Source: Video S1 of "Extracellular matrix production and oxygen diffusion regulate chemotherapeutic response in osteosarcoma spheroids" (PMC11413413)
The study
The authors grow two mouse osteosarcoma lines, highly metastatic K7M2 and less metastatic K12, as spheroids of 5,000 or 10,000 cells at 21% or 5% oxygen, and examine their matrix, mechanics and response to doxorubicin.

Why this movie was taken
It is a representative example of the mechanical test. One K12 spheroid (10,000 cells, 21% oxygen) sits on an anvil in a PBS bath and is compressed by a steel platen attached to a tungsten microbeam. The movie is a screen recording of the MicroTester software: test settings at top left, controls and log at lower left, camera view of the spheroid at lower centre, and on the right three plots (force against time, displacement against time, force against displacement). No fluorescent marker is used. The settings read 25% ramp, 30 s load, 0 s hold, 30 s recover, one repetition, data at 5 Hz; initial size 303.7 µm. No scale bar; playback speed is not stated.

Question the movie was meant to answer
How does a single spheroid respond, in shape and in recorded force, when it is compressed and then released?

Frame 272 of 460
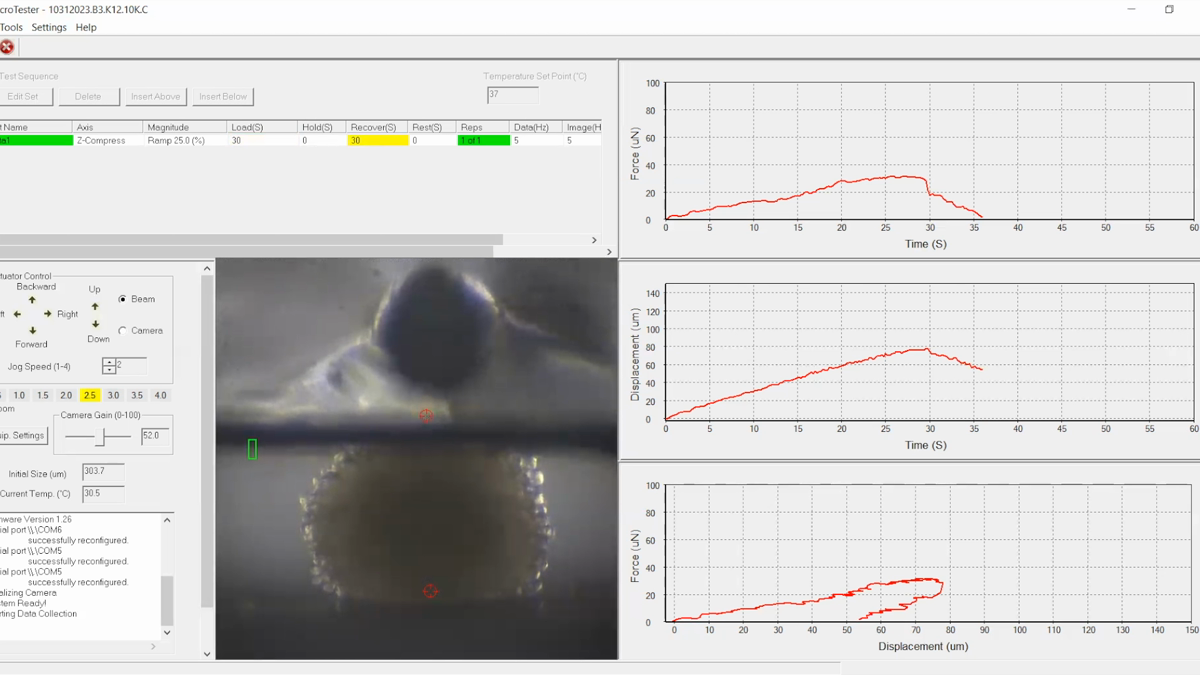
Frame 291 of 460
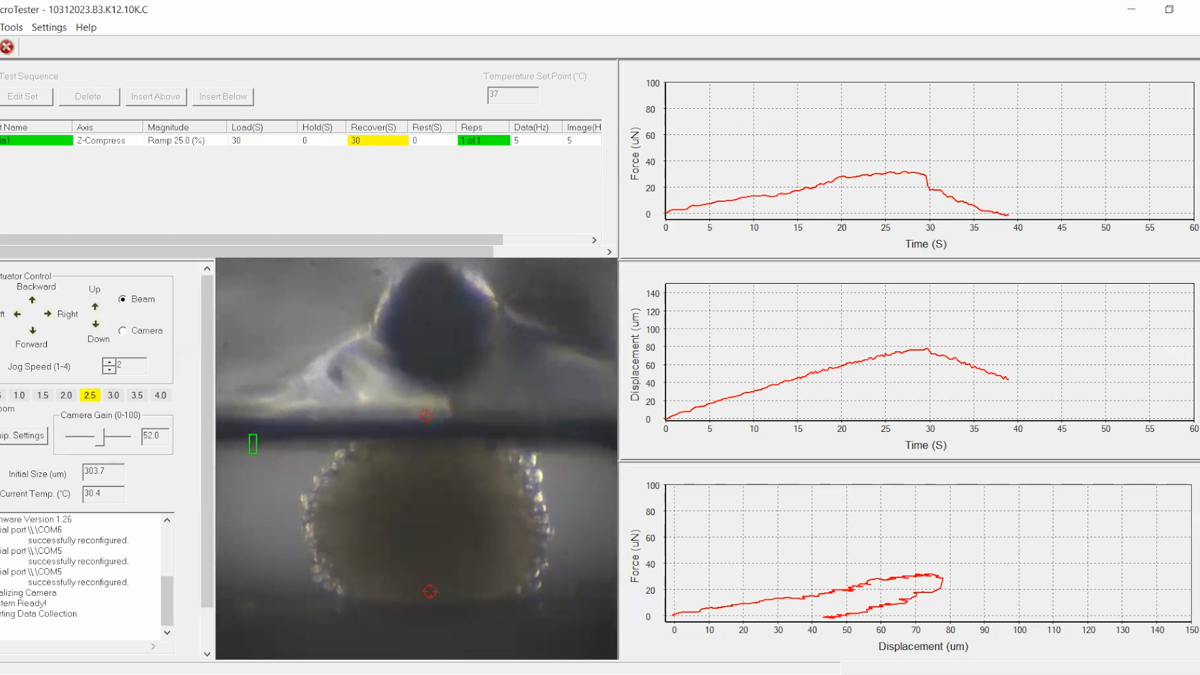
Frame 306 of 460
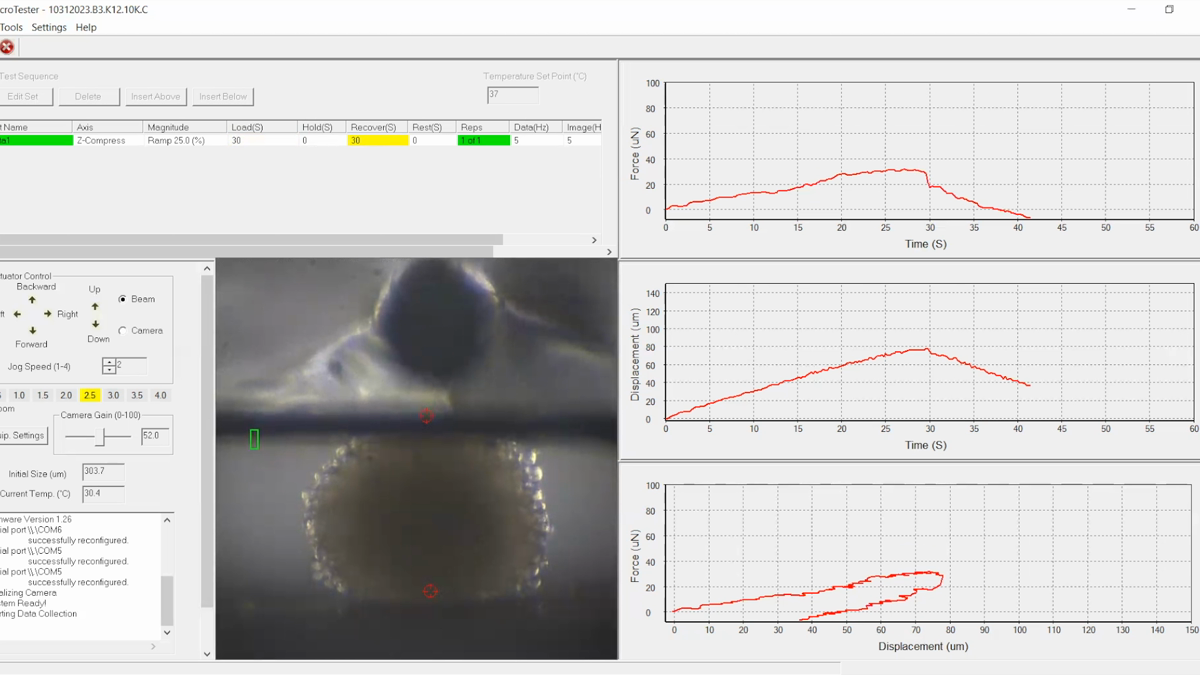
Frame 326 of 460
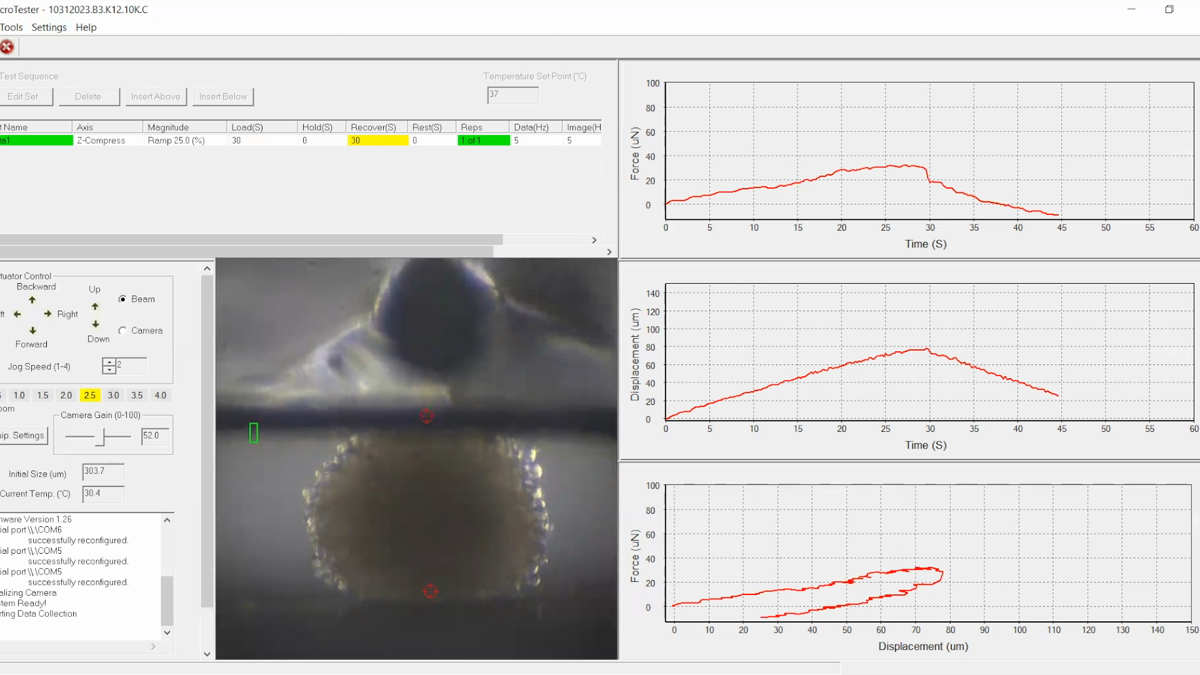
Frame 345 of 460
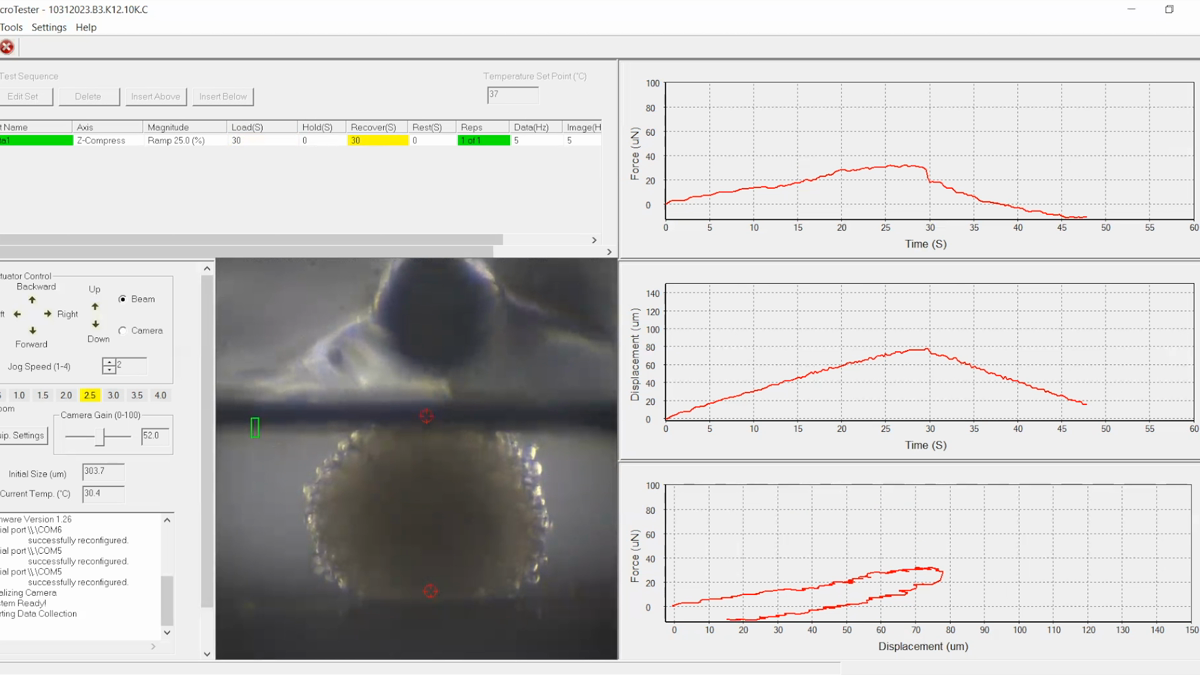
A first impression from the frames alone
Release force settles smoothly onto a negative floor: re-zeroed to that floor, release is curved while loading was nearly straight. Seen: force passes zero near 38 s, reaches about -6, -9, -11 and then -13 µN, and flattens over the last several seconds while the platen still rises. Inference: a smooth approach to a flat floor looks more like contact force fading to a shifted zero than like growing adhesive pull. If -13 µN is the true zero throughout release, the tissue still pushed with about 22 µN at 62 µm and 12 µN at 44 µm, so the loop narrows greatly. The re-zeroed release then steepens with compression, as expected for an elastic rounded body in contact, whereas first loading was almost linear. That would suggest loading mixes elastic resistance with time-dependent relaxation or tracking error, and that release may be the cleaner estimate of elasticity.

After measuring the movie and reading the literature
Squashed tumour ball's release force settles below zero
In one test of one squashed ball of bone-cancer cells, the recorded force levelled off about 13 micronewtons below zero on release, which looks more like a shifted zero than a growing pull, but the idea that release is the cleaner elastic curve was not borne out.

This is one cycle on one K12 spheroid, and the tests that would settle the matter (lifting the platen clear, an empty cycle, repeated cycles) are not in the movie.

The spheroid was squeezed by a quarter of its height and released. The first reader noticed that the release force glides onto a flat negative floor, and argued that this floor is the true zero and that the re-zeroed release is the more elastic limb.

The floor is real. Force crosses zero near 38 s, reaches -11.6 µN at 50 s and stays at -13.05 ± 0.10 µN over the last four seconds. It is not clipped. But the platen is slowing too, so the strictly flat part covers only the last 3 µm.

The shape contrast mostly fails. Between 10 and 62 µm loading and release have overlapping curvature, slopes of 0.421 and 0.395 µN/µm, and a nearly constant gap of 19.6 ± 1.0 µN. Loading looks straight overall because it is concave at small compression and flat near the peak. Below 40 µm the limbs do differ. A modulus taken from release would change little over the middle range.

What shifts the zero? At reversal force falls about 12 µN in about a second while the platen rises 3-4 µm. That nearly equals the final floor, and adding 13 µN makes release continue from the loading peak. Of twelve step times tried in a viscoelastic contact model, only the reversal stands out, with a step of 10.8 µN; models without a step fit worse and predict a recovery toward zero that is not seen. Against this, the step model also predicts some recovery, and a fast tissue response at reversal would favour the same moment. An offset in the instrument's force calculation is thus inferred, not shown. Vertical tracking slip looks too small.

Adhesion is not excluded. Tissue stays on the platen without a visible gap. At the end all six equatorial and lower flank patches stand about 2-5 µm higher than before the test, and the anvil footprint looks narrower by eye, as if the spheroid were being peeled off the anvil. Yet it is slightly flattened, not stretched, and force stays flat as it rises. This indicates attachment, not a 13 µN pull. A preload zeroed away at the start would need about 47 µm of compression on the re-zeroed curve, and fits poorly.

In the passages and figures examined, the paper gives only moduli from a 'linear region' and does not plot release. Failure to return to zero and adhesive negative force are both known, so this is chiefly a caution about measurement in one test.

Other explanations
1. Real adhesive pull on the platen (about 25%). FOR: tissue stays on the platen with no visible gap. At frames 430-450, 6 of 6 equatorial and lower flank patches sit 1.2-2.7 px (about 2-4.6 µm) higher than at the start, while the two upper patches at the platen sit 0.6-1.0 px lower. In 6 of 6 of these patches motion per platen motion rises from 0.36-0.55 in early loading to 0.52-0.71 in frames 360-380; side anvil patches do not move. The anvil footprint looks narrower by eye. AGAINST: force stays flat while the body rises, no snap, no neck, no elongation. Attachment is supported; its force is unmeasured. A body slack on the anvil would also read true zero.
2. Fast tissue viscoelasticity without offset (about 15%). FOR: the drop coincides with reversal and two relaxation times fit better than one. AGAINST: predicted late recovery of +0.37 to +0.65 µN/s is absent and BIC is worse by about 40.
3. Preload zeroed away at the start (about 10%). FOR: wide platen contact before the test. AGAINST: on the re-zeroed release curve 13 µN needs about 47 µm of compression, while start and end shapes differ by a few µm.
4. Tip-tracking slip: the green box drifts 12-17 px sideways but follows the platen vertically within 1-2 px, about 2-3 µm. With an assumed beam stiffness near 0.5 µN/µm (from wire diameter and an assumed ~58 mm length) that is 1-1.5 µN. Probably too small.
5. Steady drift: poor fit (elastic rms 5.43, viscoelastic 2.64) and a flat end. Items 4 and 5 together about 5%.

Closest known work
Nearest: PMC10649393 (opened, passages): return-to-zero error after first loading of strain-gauge load cells, attributed mainly to hysteresis. Same: force does not return to its starting zero after a first cycle. Differs: metal load cell, no tissue, no camera-tracked beam.
PMC5646263 (opened, passages): AFM on liver cancer cells; negative retraction force fitted with an adhesive contact model, with jumps; non-adhesive cells fitted without. Same: retraction limb used for modulus, negative force read as adhesion. Differs: single cells, and jumps that are absent here.
PMC9468677 (opened, passages): magnetically flattened spheroids; no platen release limb in the passages read.
PMC8786121 (not opened, abstract only): organoid tweezers against parallel-plate compression.
PMC11538219 and PMC12841442 (opened by keyword): no mention of this tester found.
Left as new: only one worked instance, a ~13 µN floor in a spheroid microbeam test. The searches found no matching report, but cover titles and abstracts only.

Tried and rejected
Contact width by thresholding returned nearly the full search window in every frame, so contact was judged by eye only. Background patches near the beam could not give actuator position. A temperature-box crop missed the field. Rigid lift-off: in frames 385-425 the patches moved only partly with the platen (slopes 0.35-0.67), and the two platen patches disagreed (the left overlaps the moving green box; the right did not show the step at frame 420), so rigid lifting is not claimed. Central anvil patch tracking was unusable. Upper flank tracking was poor at high compression. No snap or step of detachment seen in the force trace.

